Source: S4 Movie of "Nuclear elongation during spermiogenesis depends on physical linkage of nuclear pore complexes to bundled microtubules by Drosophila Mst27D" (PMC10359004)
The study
The authors examine how the round nucleus of the early Drosophila melanogaster spermatid is reshaped during sperm formation. They ask what the testis protein Mst27D does, using tagged proteins, cultured cells, mutants and live imaging of spermatid cysts (groups of 64 interconnected spermatids).

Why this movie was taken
It is part of the description of microtubules near the nuclei in control spermatids with normal Mst27D function. Cysts were released from dissected testes and filmed by spinning disc confocal microscopy at 25°C, around the start of nuclear elongation. EGFP-α-tubulin (green) marks microtubules; histone H2Av-mRFP (magenta) marks chromatin and so the nuclei. The single panel is a maximum intensity projection of a region containing some of a cyst's clustered spermatid nuclei. The cyst can move during filming. The printed clock (h:min:sec) runs from 0:00:00 to 5:15:52, about 1 min per frame, and counts from the start of the movie. Scale bar 5 µm.

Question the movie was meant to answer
How are microtubules arranged around the spermatid nuclei during this period, and do their arrangement and the shape of the nuclei change over time?

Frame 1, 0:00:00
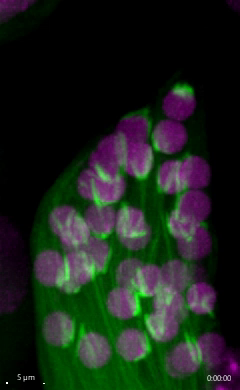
These spermatids sit at the threshold of nuclear shaping: their nuclei are still round, but each has already begun to acquire a sided microtubule array. The 64 sister spermatids of a cyst develop in synchrony, joined by cytoplasmic bridges and enclosed by two somatic cyst cells. In Drosophila, microtubules gather along one face of the spermatid nucleus in the "dense complex", nuclear pores concentrate beneath them, and the nucleus then flattens, elongates and condenses into a needle. Mst27D is thought to help couple the pores to these microtubules; this control cyst shows the normal course.

H2Av-mRFP fills smooth discs about 4.5 µm across, so the chromatin is spread through the nucleus and not yet tightly compacted. EGFP-α-tubulin is concentrated asymmetrically: the nucleus nearest the cyst tip wears a cap over one pole, its neighbour has a crescent along one flank, and others carry bands or streaks, probably similar arrays seen face-on in projection. The arrays point in different directions, so the nuclei do not yet share a common orientation. Fainter fibres run lengthwise between the nuclei, probably growing axonemes and cytoplasmic microtubules of the tails. The movie can now test whether the arrays reorganise as the nuclei change shape.

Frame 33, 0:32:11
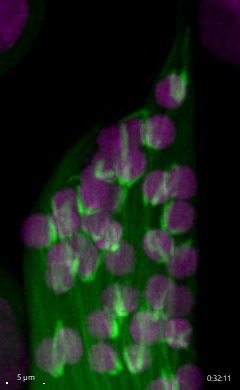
The nucleus nearest the cyst tip shifts its microtubule array from one pole to one flank, while its sisters keep one-sided arrays on round nuclei. Within about 25 minutes the compact cap on its tip-facing pole spreads into a broader, paler sheet over nearly half the nucleus, still with spikes projecting past the tip-facing edge. A shift of this kind is expected here: the dense complex begins as a cup on the side opposite the mitochondrial nebenkern, then moves to the lateral side where the nuclear pores are concentrated (PMC7765066). In this nucleus either the array slid over the envelope or the nucleus turned with its array attached; evenly spread H2Av-mRFP cannot distinguish these. It also fits the reading that bands and sheets are the same array seen from other angles.

Elsewhere, neighbouring nuclei slide past one another while keeping bright edges, without reaching a common orientation. Nuclei remain close to 4.5 by 4 µm, so a persistent array does not measurably reshape them within 30 minutes. The force or coupling needed probably builds up more slowly. Fine tubulin fibres also become visible beyond the tip nucleus, through growth or because cyst movement brought them into view.

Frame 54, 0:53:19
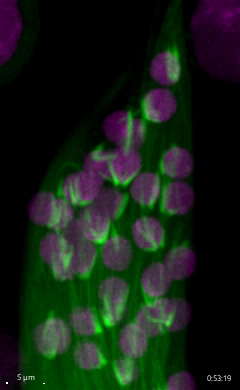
The spermatids are still in the pre-elongation phase: they keep their one-sided microtubule arrays while the nuclei spread along the cyst. Nuclei near the tip advance further toward it and those farther back hardly follow, so crowded neighbours separate. Cyst movement may contribute.

Separation clarifies the arrays. The tip nucleus keeps its flank sheet and spike, while its neighbour keeps a crescent on the opposite flank. Many other arrays appear as narrow bands or streaks converging on a bright point, often on the side away from the tip. That point may lie near the basal body, which is unlabelled here. One nucleus midway along the cyst, previously without an obvious array, gains a streak and spike at its tip-facing pole, through local assembly or rotation into view.

Isolated nuclei remain round with diffuse H2Av-mRFP. A teardrop outline farther back is probably two nuclei sliding into overlap, not the first elongation. Arrays therefore persist for nearly an hour without clear reshaping.

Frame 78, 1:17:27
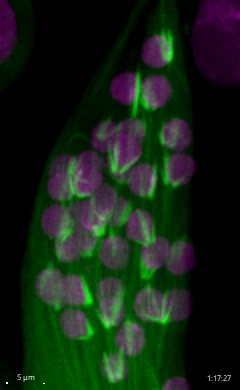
The spermatids keep moving their nuclei independently while their one-sided arrays persist, and the first local changes of shape and chromatin now appear beneath an array. Rear nuclei move tipward by as much as about 7 µm, whereas some midway along the cyst barely shift, so drift of the whole cyst cannot explain it. Each array travels with its nucleus, suggesting firm attachment to the envelope.

One nucleus near the tip slides clear of the nucleus beneath it, and its tubulin appears as a straight rod along the flank, extending past the rear edge. It is probably a sheet seen edge-on: the tip nucleus's broad sheet likewise narrows to a flank strip, as expected if it turned. The rod hardly lengthens, so clearer separation, rather than growth, exposes it.

Chromatin is straight-sided along this rod and beside several rear arrays, as if the envelope were flattened under the microtubules. H2Av-mRFP is also brightest along the rod-bearing face, by up to about half over the nuclear centre in the last few minutes. The peak lies just inside the tubulin peak, so chromatin may be concentrating there, although a flat face seen edge-on could exaggerate it. Overall elongation is still not clear.

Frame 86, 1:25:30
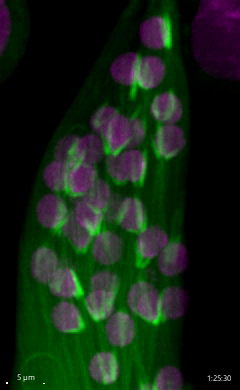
The spermatids continue to reposition their nuclei with arrays attached, and shaping still goes no further than local flattening. Over these 8 minutes the nuclei nearest the tip advance by about 2.5–4 µm while most of the rear ones move much less, so the group stretches along the cyst. A nucleus outside the cyst moves the same way by nearly 1.5 µm, so shared drift accounts for part of the advance; forces within the tails or cyst cells, or deformation of the cyst, could add the rest.

The turning nuclei reveal the array's form. The tip nucleus's patchy sheet sharpens into a straight flank strip no longer than the nucleus, bordering straight-edged chromatin, which strengthens the case for a flattened face. H2Av-mRFP is modestly brighter along that face and along the neighbour's rod than in the nuclear centre. Behind them, a nucleus with a flank crescent comes to show two curved bands framing a clearer centre, probably because it rotates its array toward the viewer. Microtubules may therefore be denser at the array's margins than across its middle. A midway nucleus keeps two arms converging on a rearward point, with angular chromatin between them.

The neighbouring rod stays about 6 µm long, so there is no net growth.

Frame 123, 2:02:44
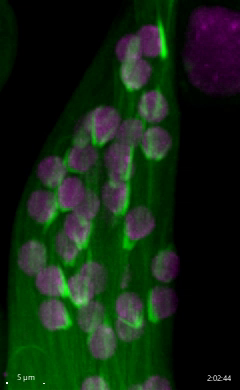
The spermatids turn and shuffle their nuclei without elongating them, and the turning clarifies the array's shape. A midway nucleus with two arms converging rearward shows a single bright flank strip within about 6 minutes. The reverse happens near the tip: the slim rod widens into a paler band as its nucleus advances about 2.5 µm and draws almost level with the tip nucleus. These opposite changes fit one curved sheet with dense margins seen edge-on or face-on, better than assembly and loss of separate bundles.

The tip nucleus's own array is meanwhile becoming tailward. Its tipward spikes have gone, and its flank strip, now nearly 5 µm long, ends level with or slightly beyond the nucleus's rear edge. The array has therefore shifted along the nucleus, or the nucleus has turned, since it was a tip-facing cap.

Movement is not a collective march. The tip nucleus slips back about 1 µm and a rear nucleus about 2.5 µm, while the surroundings drift tailward by more than 2 µm, so these retreats may be passive. The nuclei that advance against this drift need local forces, perhaps microtubule motors. Several arrays now lie lengthwise with rearward points, but a tip-facing spike persists. The tip nucleus keeps straight-edged, brighter H2Av-mRFP beneath its strip, so local chromatin change as well as flattening precedes clear elongation.

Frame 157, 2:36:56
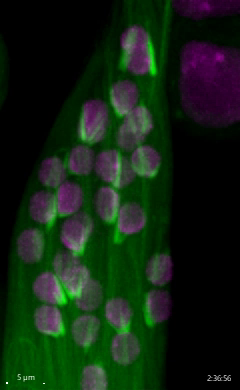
The spermatids exchange positions at the cyst tip while their arrays stay attached and mostly tailward. The nucleus whose rod had opened into a pale band moves slightly forward and overtakes the former tip nucleus at about 2:10. The overtaken nucleus, with its bright straight flank strip, slips back about 2–2.5 µm and the nucleus behind them about 3 µm. Nuclei outside the cyst shift tailward by about 4 µm, so drift or pressure from the surroundings probably drives much of this retreat. Midway nuclei barely shift and the overtaking nucleus moves the other way, so drift is not the whole story; nuclei are still mobile and not locked into final positions.

As the two slide apart, the new tip nucleus's band is seen to continue past its rear edge as a strip of similar width. This is the same array that earlier appeared as a rod reaching past that edge, so rod and band are two views of one flat sheet extending toward the tail, perhaps to the unlabelled basal body. The overtaken nucleus's strip is about 5 µm long and now reaches the rear edge or just beyond.

Nuclei are also narrowing: isolated ones are typically about 3.5–3.7 µm across their short axis, against 4.1 µm at the start, while their length stays near 4.4–4.5 µm. One midway nucleus looks D-shaped, flat beneath its strip. Several such nuclei show brighter H2Av-mRFP along the array side.

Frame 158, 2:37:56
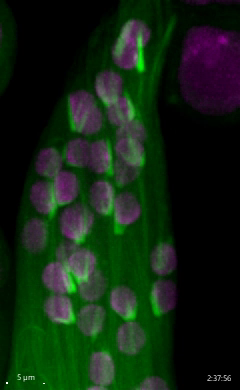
The cyst as a whole shifts and rolls within a minute, giving a new view of arrays that have not themselves changed much. Nuclei along its length are displaced by about 1.5–2.5 µm: all move roughly 1.4 µm tipward, those near the tip swing to one side and those at the rear to the other, and the outline bends. A large nucleus outside the cyst moves tipward too. This jump is therefore mechanical and says little about active nuclear migration.

The roll shows the same arrays from another angle. Behind the tip pair, a nucleus with a flank crescent now displays two bands converging rearward around a clearer centre, while a paired-band neighbour becomes a single bright flank strip. The coordinated switch is more simply explained by rotation than by simultaneous assembly and disassembly, further supporting one curved sheet with dense margins. The strip on the second nucleus from the tip stays near 5 µm.

A large, elongated midway profile broadens into two lobes, probably two overlapping nuclei, so long outlines here need caution as evidence of elongation. The flat, H2Av-mRFP-bright edge under the second nucleus's strip survives the change of view, with no new reshaping evident.

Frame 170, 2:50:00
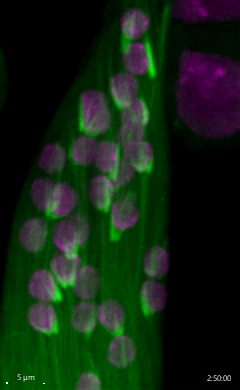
The cyst swings back from its sideways bend, and its nuclei then spread apart along its axis with their one-sided arrays still attached. Most of the sideways displacement is undone within two minutes, whereas about 1 µm of the tipward shift remains. As the cyst returns, the nucleus behind the tip pair recovers its flank crescent, which confirms that its two bands were a change of view. Its neighbour keeps the bright flank strip, so the original view is not fully restored.

The two overlapped tip nuclei keep separating throughout, their centres going from about 2.5 to nearly 5 µm apart, while the rear nuclei slide 1.5–2 µm tailward. Such slow stretching could come from forces within the tails or from the cyst straightening.

Separation shows that the tip nucleus's sheet continues past its rear edge, beside the nucleus behind it. That neighbour, the former tip nucleus, carries a straight strip of about 5 µm along its straight-edged flank, where H2Av-mRFP is about a third brighter than in the nuclear centre. Farther back, a nucleus that slides over its neighbour now shows paired bands converging rearward. Most arrays whose direction is clear now point tailward, although the view has changed. Some nuclei look slightly longer than wide, but none clearly lengthens during these 12 minutes.

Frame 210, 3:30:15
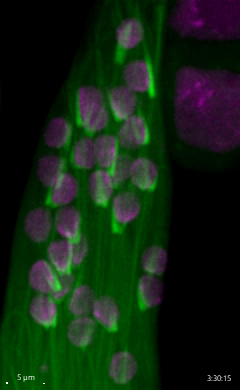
The spermatids keep shuffling their nuclei with their one-sided arrays attached, and shaping proceeds only as slow narrowing. Along one flank of the cyst, nuclei move tipward by about 1.5–3.5 µm, while several near the rear slide 2–2.5 µm tailward. Those nearest the tip first edge forward, then fall back. A nucleus outside the cyst shifts similarly, so part of that retreat may be drift; the opposing movements elsewhere need local forces, such as sliding along the tails or deformation of the cyst.

This shuffling uncovers hidden structure. The large midway profile resolves into two overlapping nuclei, confirming that it was not one elongating nucleus. As the tip pair separates, the tip nucleus's sheet stands out as a strip reaching about 2 µm beyond its rear edge. Nearly all clear arrays now extend tailward, strengthening the case for a common polarity: the cap that faced the tip at the start is now a 5.5 µm flank strip ending about half a micrometre behind its nucleus.

That nucleus has a flat face beneath the strip, with H2Av-mRFP about 40% brighter there than in its centre. Its width across the array is about 3.6 µm, down from about 4 µm in the first hour or so, while its length is unchanged at 4.4 µm. Flattening and local chromatin enrichment therefore go together, without clear elongation.

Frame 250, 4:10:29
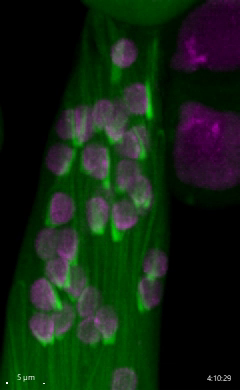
The spermatids rearrange their nuclei while something outside pushes or carries the cyst tip tailward, and nuclear shaping makes little further progress. The two tipmost nuclei fall back about 2.5–3 µm, mostly by about 4:00, as the large nuclei outside the cyst shift the same way and a tubulin-rich neighbour enters beyond the tip. Drift or compression by surrounding tissue therefore probably explains much of this retreat.

It cannot explain everything. Along one flank, two touching nuclei part: one moves tipward about 1.5 µm and the other tailward about 2.5 µm, while several midway nuclei shift 1 µm or less. Local forces or uneven stretching of the cyst must act too.

The arrays stay attached throughout, and those on separate nuclei whose direction is clear all point tailward. The strip on the second nucleus from the tip stays near 5.5 µm beside a clearly D-shaped nucleus, and the tip nucleus keeps its strip past the rear edge. H2Av-mRFP remains about 40% brighter along the second nucleus's flat face, and other nuclei show bright array-facing edges or rear poles. In other work, chromatin condenses beneath the pore-bearing envelope under the dense complex, shown in elongating spermatids lacking centrioles (PMC7765066). Similar local condensation may be starting here, but clear elongation is absent.

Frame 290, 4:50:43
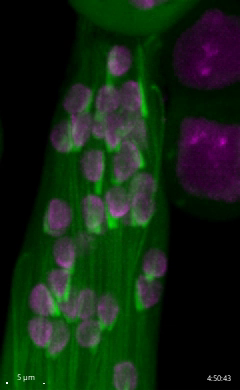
The spermatids regroup their nuclei against the flow of their surroundings, while shaping advances as modest narrowing. From about 4:24 the tip nucleus falls back about 1.5 µm, much as the large outside nuclei do, so drift or compression explains most of this. Several nuclei behind it instead move 2–3 µm tipward, crowding beside the D-shaped second nucleus, so local forces must act within the cyst. Midway, what briefly looks like one long nucleus resolves into two sliding apart.

A tubulin bundle with a hooked end, at the cyst margin, advances about 6 µm tipward in uneven steps. This could be growth, sliding or a bending tail process.

Arrays remain attached and tailward, and the second nucleus's strip stays near 5.5 µm. Several separate nuclei now look oval along the cyst axis, typically about 3.2 by 4.3 µm. Their length has not passed the original 4.5 µm while their width has dropped by about a fifth, so they have flattened or narrowed rather than lengthened. H2Av-mRFP is no longer even: many nuclei have a bright band along the array-facing side or a bright rear pole where the array's arms converge. This fits chromatin concentrating under the microtubule-bearing envelope.

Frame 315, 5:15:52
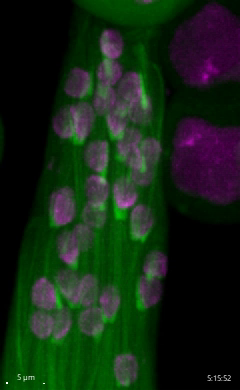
The spermatids resume their tipward shift as the movie ends, with tailward arrays persisting and nuclei narrowed but elongation still unclear. Nuclei near the tip advance about 2–3.5 µm, midway ones about 1–1.5 µm, and most rear ones less than 1 µm. The outside nuclei shift too little to explain this, so cyst stretching or local forces probably contribute. Not all obey: one midway nucleus separates from its neighbour and moves 2 µm tailward.

As another midway nucleus slides off a paler one, its tubulin continues past its rear edge, again showing a tailward sheet. The hooked bundle advances 3 µm alongside nearby nuclei, making transport or deformation as plausible as growth.

Nuclei are oval, D-shaped or tapered toward the tail, and a few are about 5 µm long, at most a hint of early elongation. Many keep brighter H2Av-mRFP along the array-facing side or at the rear pole. On separate nuclei the array side is now typically about one and a half times as bright as the opposite side, compared with 1.2 times at the start. Over five hours the arrays became tailward, the nuclei narrowed from about 4.1 to 3.2 µm at nearly constant length, and chromatin became locally enriched beneath the arrays.

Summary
A spermatid prepares to reshape its nucleus by organising microtubules along one side of the envelope, where other work places the dense complex and the nuclear pores (PMC7765066). At 0:00:00 the nuclei are round, about 4.5 by 4.1 µm, and already carry one-sided arrays pointing in mixed directions. The most telling one caps the tip-facing pole of the nucleus nearest the cyst tip. By 0:32 it is a flank sheet, by about 2:03 a strip reaching the rear edge, and by 3:30 a 5.5 µm strip ending behind the nucleus. Its neighbour, whose rod opens into a band, overtakes it at about 2:10. As nuclei turn, and as the cyst rolls near 2:38, strips, bands and paired arms interchange, best explained by one curved sheet with dense margins. Arrays stay with their nuclei while these shuffle along the cyst. From about 1:10 some nuclei show a straight face with brighter H2Av-mRFP beneath the array, and by the end many do. Nuclei narrow gradually to about 4.4 by 3.2 µm, but needle-like elongation is not reached. Surrounding tissue and cyst deformation account for some of the movement.

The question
The movie answers this partly. Microtubules form one-sided sheets closely attached to the nuclei throughout. Their direction changes: among separate nuclei with a clearly sided array, about 45% extend tailward and 30% tipward in the first half hour, still mixed until about 2:00, and after 3:30 essentially none point to the tip. Nuclear shape also changes: separate nuclei keep their length but lose about a fifth of their width, becoming D-shaped, oval or tapered. Definite elongation is not shown. Projection, overlap and rotation obscure true length and the sheet's full form, and repeated views of a limited set of nuclei make the proportions approximate. Arrays precede most of the shape change and sit over the flattened face, but without perturbation the movie cannot show that they cause it, nor what Mst27D contributes.

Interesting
1. Sister nuclei move independently, some overtaking others or moving against the drift of surrounding tissue, with arrays attached. Motors acting on tail microtubules could move them, though cyst stretching contributes. I am confident of the relative movement, not its cause. Track nuclei, basal bodies and cyst-cell membranes in 3D, then inhibit dynein, kinesins or actin.

2. Separate nuclei project a smaller area at the end, about 10.5 against 14.7 µm². They may lose volume before obvious compaction, or present flattened sides. The smaller profiles are clear; volume loss is speculative. Measure volume in unprojected stacks with an envelope marker, correcting for bleaching and testing culture or osmotic effects.

3. H2Av-mRFP becomes brighter along the array-facing side of many nuclei: typically about 1.2 times the opposite side at first and 1.5 times in the last 45 minutes. Chromatin may condense first beneath the microtubule-bearing envelope, as reported under the dense complex in spermatids lacking centrioles (PMC7765066). Confidence in the asymmetry is good and in its cause moderate, because a flat face seen edge-on also looks brighter. Compare H2Av with DNA, pore and lamin markers in single optical sections, with and without Mst27D.

